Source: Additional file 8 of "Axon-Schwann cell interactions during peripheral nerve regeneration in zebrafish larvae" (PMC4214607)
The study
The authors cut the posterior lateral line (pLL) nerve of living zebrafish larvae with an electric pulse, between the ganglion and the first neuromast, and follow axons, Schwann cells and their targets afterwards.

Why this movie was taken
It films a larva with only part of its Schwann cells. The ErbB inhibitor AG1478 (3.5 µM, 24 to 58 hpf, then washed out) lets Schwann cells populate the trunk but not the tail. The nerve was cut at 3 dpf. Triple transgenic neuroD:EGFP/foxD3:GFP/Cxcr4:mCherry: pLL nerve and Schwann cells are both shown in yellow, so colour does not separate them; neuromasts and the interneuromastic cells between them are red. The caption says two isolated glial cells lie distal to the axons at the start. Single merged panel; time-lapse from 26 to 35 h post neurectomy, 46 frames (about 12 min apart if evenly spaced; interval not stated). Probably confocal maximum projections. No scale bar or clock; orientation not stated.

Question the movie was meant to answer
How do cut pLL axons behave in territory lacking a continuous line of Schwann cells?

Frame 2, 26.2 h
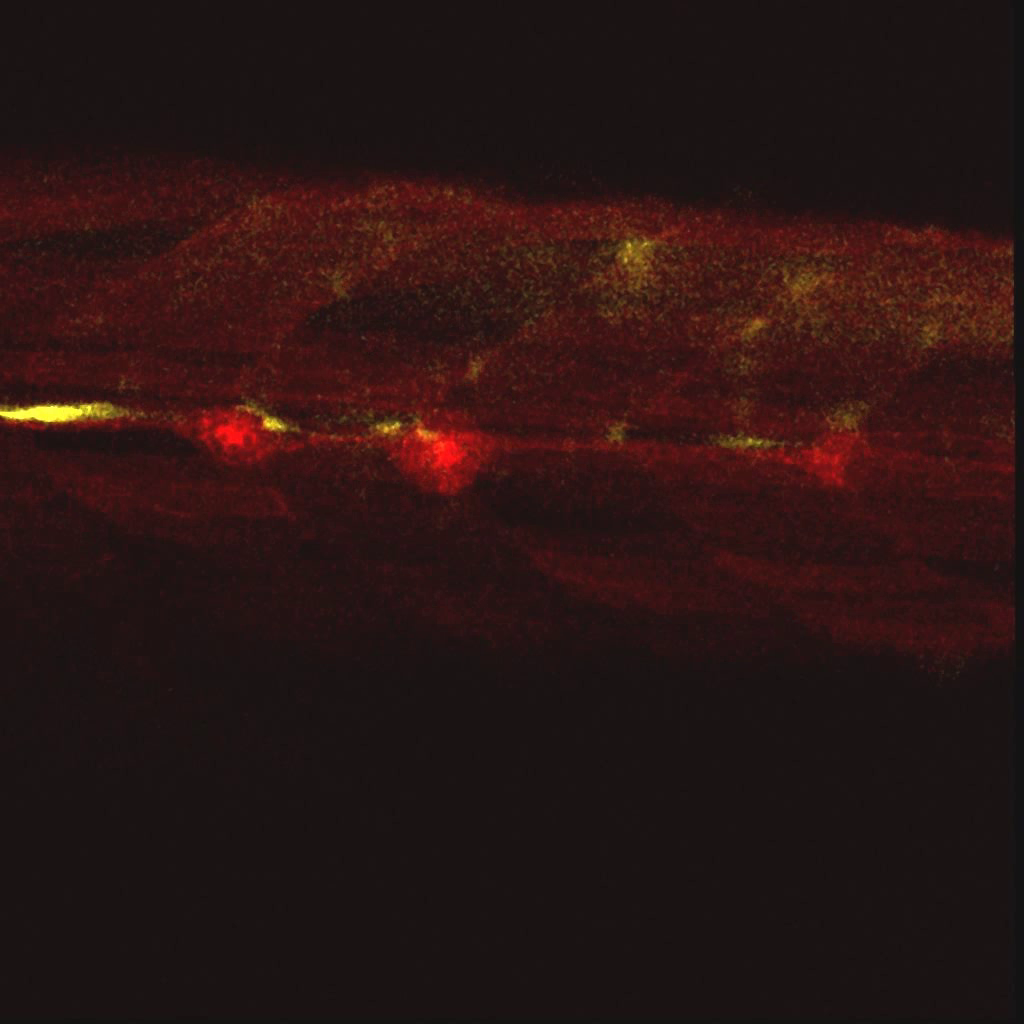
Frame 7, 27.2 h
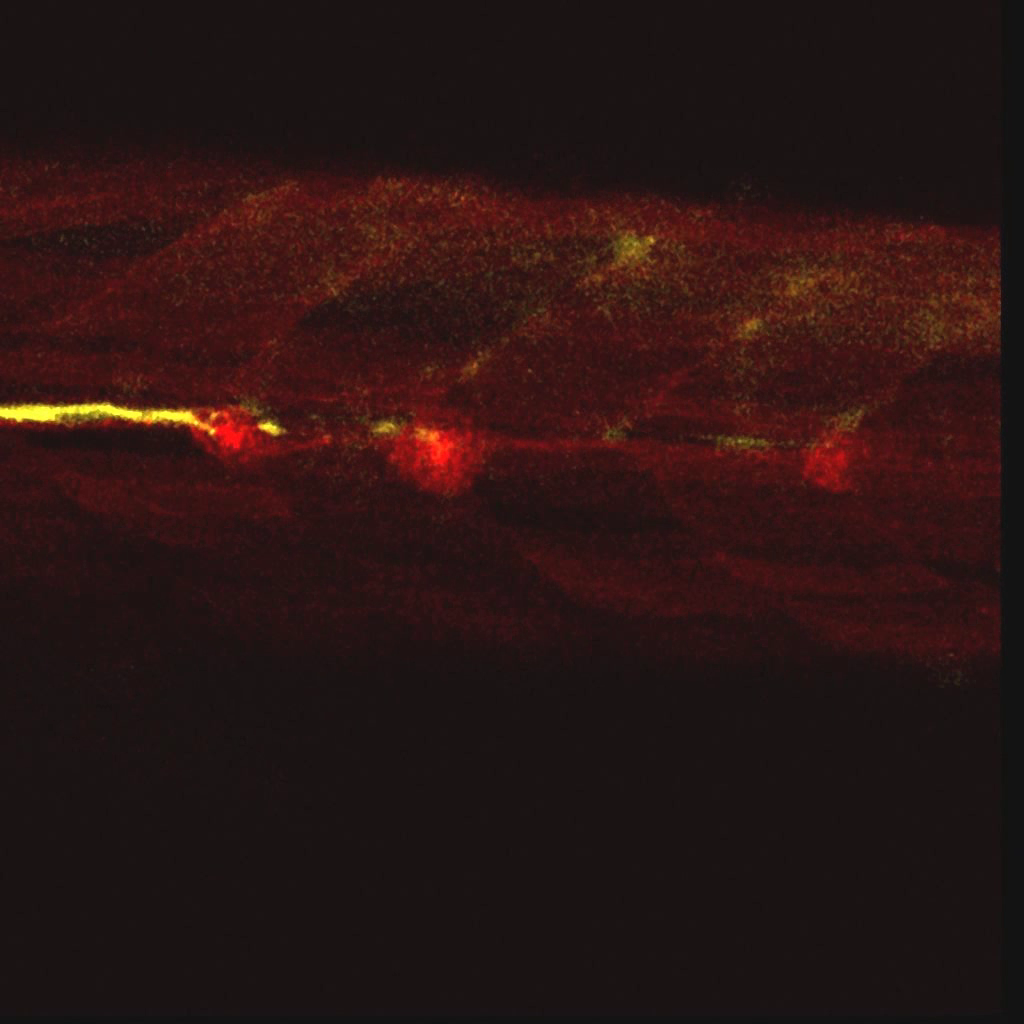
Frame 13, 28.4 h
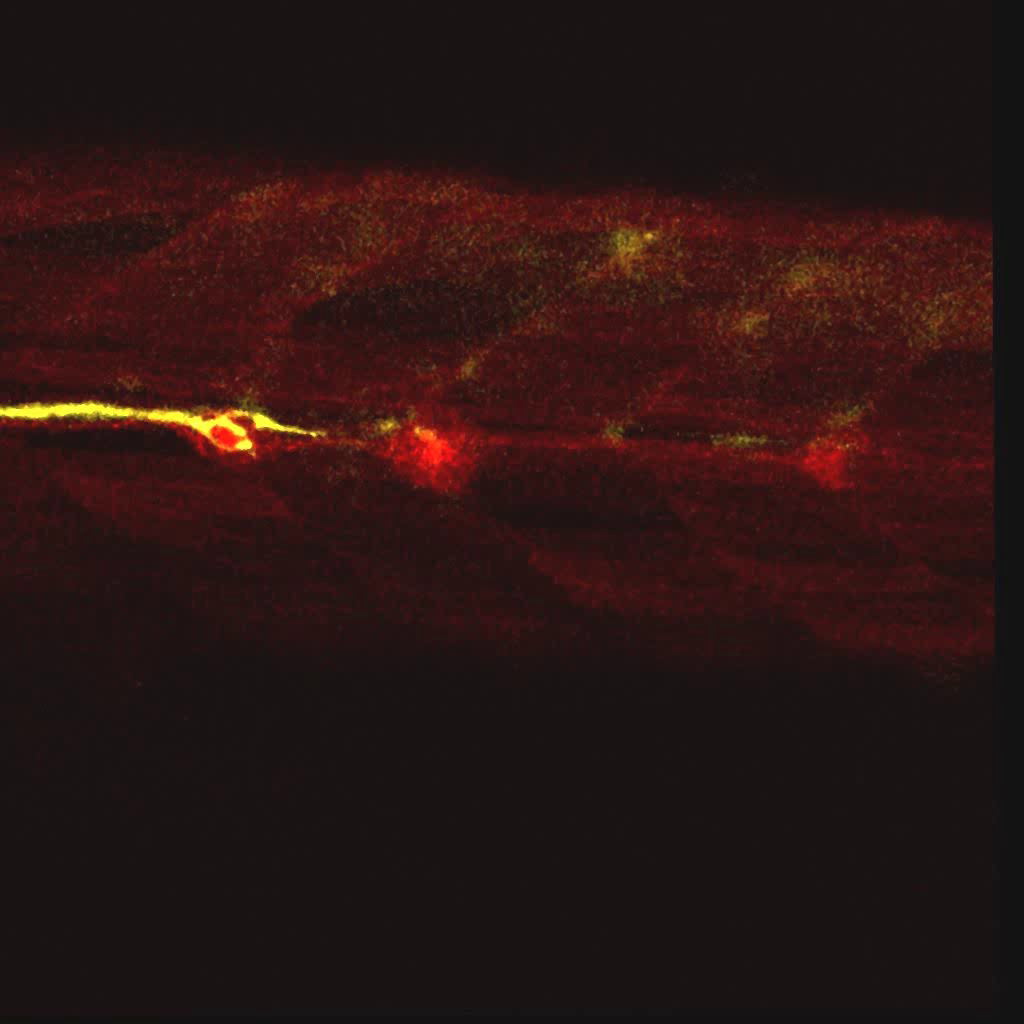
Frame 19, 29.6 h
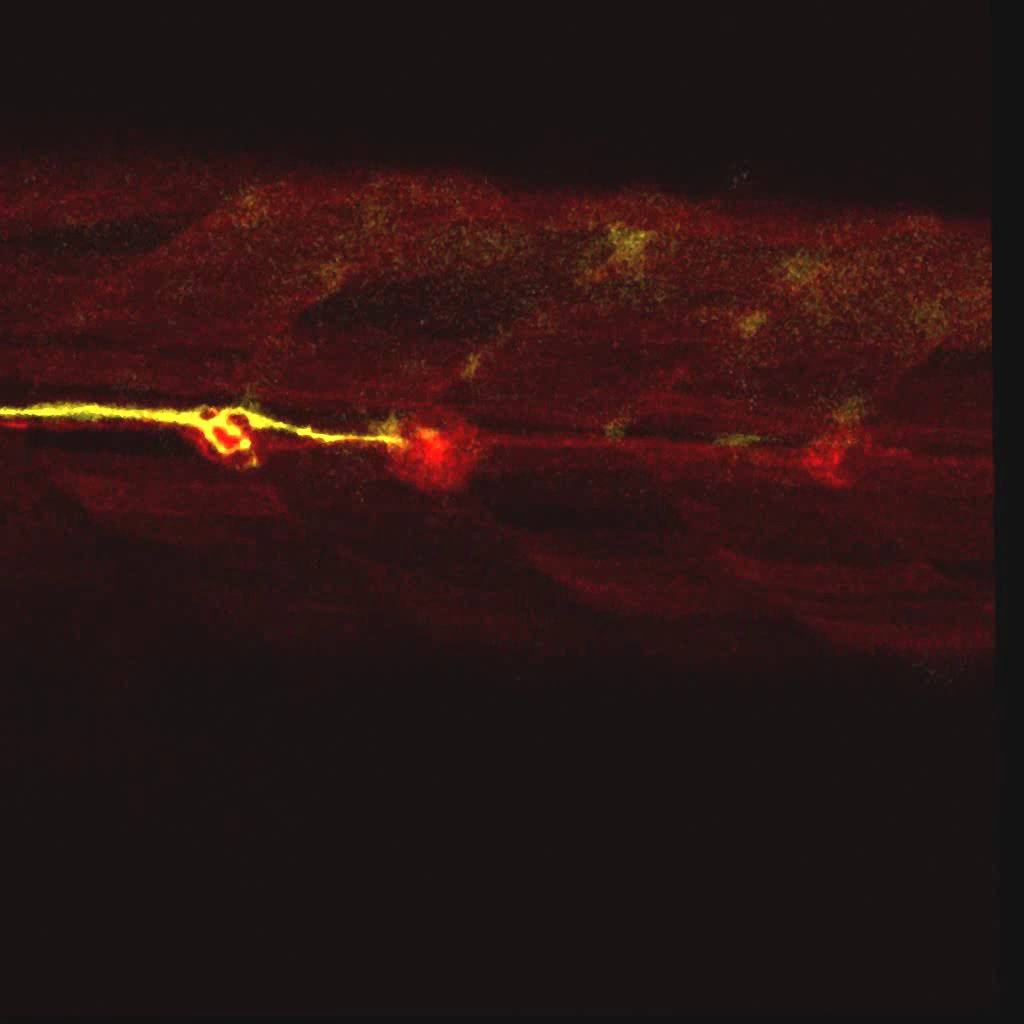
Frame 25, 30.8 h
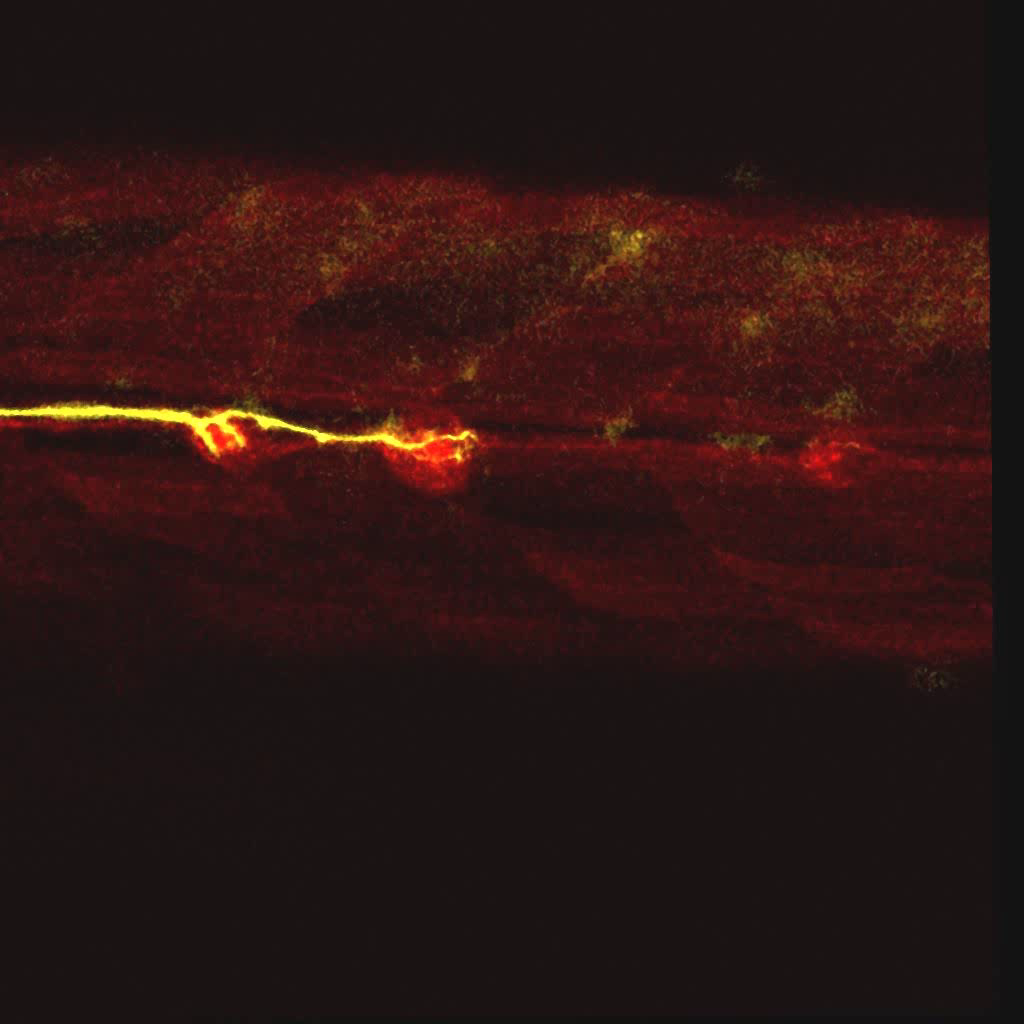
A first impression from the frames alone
Axons leave the first neuromast by the isolated cell's route, off the interneuromastic strand, and join the strand halfway. Seen: the Cxcr4:mCherry strand leaves the lower far edge of the first neuromast, while the GFP-labelled outgrowth leaves from the upper edge through the presumed glial cell. The two converge about midway to the second neuromast, and strand label stays visible below the nerve afterwards. Inference: where both substrates were on offer, the axons took the glial one and used the strand only beyond the cell's reach. This is a local choice test that the general statement 'axons follow the strand' hides. A two-dimensional projection cannot give true contact.

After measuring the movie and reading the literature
Regrowing nerve follows a stray cell's faint trail
In one gap of one zebrafish larva, cut nerve fibres leaving a sense organ grew past a lone glia-like cell and along a faint trail that was already there, visibly apart from the usual strand of support cells, and met that strand about halfway to the next organ; whether the cell guided them is untested.

Whether the glial cell caused this route cannot be tested here: there is no ablation, no depth and no colour separating axon from glia, and the evidence is one neuromast exit in one larva.

Cut lateral line axons normally regrow along surviving Schwann cells. This larva had few in the field, and the source caption says the axons touched two isolated glial cells and then followed the trail of interneuromastic cells. The first reader saw something finer: at the exit of the first neuromast the nerve leaves by the isolated cell and meets the red strand only halfway.

That geometry is confirmed, 1 of 1. The strand leaves the lower far edge and the nerve the upper edge. They are 21 px apart at x=290 and 12 px at x=306, and converge near x=330; a second trace leaves 4-6 px between them beyond that. The nerve stays put to the end, and no yellow outgrowth appears on the first part of the strand.

Two further facts were found. A faint beaded GFP thread already joined the cell to the strand while the front was still short of the neuromast. It measured 38.2 counts in frames 1-2, above all 672 and 153 shifted paths (maximum 24.1), and dimmed to 25.0 before and around arrival. The nerve later lay within about 3-4 px of it. Also, a side branch reached the lower red rim of the neuromast in frames 13-23 and then disappeared; rim and strand root cannot be separated there.

The reading "axons took the glial substrate over the strand" is only partly supported. In the next gap the nerve also ran 7-9 px off the faint strand, mostly where no GFP patch was detected, so separation does not require a glial cell. Of four GFP patches on the corridor, the nerve touched three in projection and missed one, and at the second cell it kept to the strand's level. The thread may be debris or a remnant of the old nerve path. Depth matters too: published work places nerve and interneuromast cells on opposite sides of the basement membrane, so the two lines may never have been equal options.

The other three movies cannot repeat the test. The text and figures read (7 to 10, Additional file 9) mention neither the separated route nor the thread. Schwann guidance of these axons, with debate about interneuromastic cells, is known. What remains new is a small, local description: one regrowing nerve retracing a pre-existing GFP-positive trail before joining the strand.

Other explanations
1) Old nerve corridor (matrix, debris, straight myoseptal line) guides the axons and the cell merely sits in it: ~0.3. For: beaded, fading thread; off-strand course without a GFP patch in gap 2. Against: nothing decisive.
2) Depth: nerve under and strand within the skin, so no real choice; can coexist with the others. For: published layering. Against: weakly, a branch entered the neuromast and overlapped its lower red rim in projection.
3) Weakly labelled interneuromastic cells also on the upper route: ~0.1. For: residual red bump of 3-5 counts. Against: most upper-route red tracks GFP.
4) The thread is a dim pioneer axon: ~0.05. Against: the front was at x~126 in frames 1-3 with no bridge seen across the neuromast.
5) Drift, splice or noise: <0.02.

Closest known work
Nearest: PMC4214607 (source, opened): same larva; contact with isolated glia and strand-following already stated. Left as new: the measured separation from the strand at this one exit, the GFP thread present beforehand, and the transient lower branch.
PMC3780720 (Villegas 2012, opened): without Schwann cells many axons stray; losing glia and neuromasts together stops regrowth; proposes Schwann bands as structural guides; reports another group's finding that interneuromastic GDNF mattered and local glial loss did not. Same question, no local two-route comparison in passages read.
PMC12848573 (Roy & Hudspeth, passages opened): bundle medial to the epidermis, interneuromast cells lateral to the basement membrane; regrowth along surviving Schwann stripes. Explains two separate lines.
PMC4457030 (Xiao 2015, passages opened): ErbB2 mutants lacking Schwann cells recover the circuit poorly.
Searches did not return the original GDNF or nerve-repositioning papers; not opened.

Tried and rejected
Drift or splice. Later sliding of the nerve onto the strand. A bright second mCherry strand under the nerve. A pre-existing pioneer axon. Noise as the source of the thread. My first reading that the whole thread faded to null was wrong: averaged over frames 6, 7, 9-11 it stays just above every shifted path (25.0 against 23.3). A general glial preference is not supported: gap 2 shows off-strand growth before the GFP patch and one patch missed. Some GFP patches may be pigment autofluorescence or at another depth. S6 and S7 are single-channel, with wandering or retracting axons; S3 shows the cut site without strand label. Interval, scale and depth are not given, so no speeds or true contact are claimed.

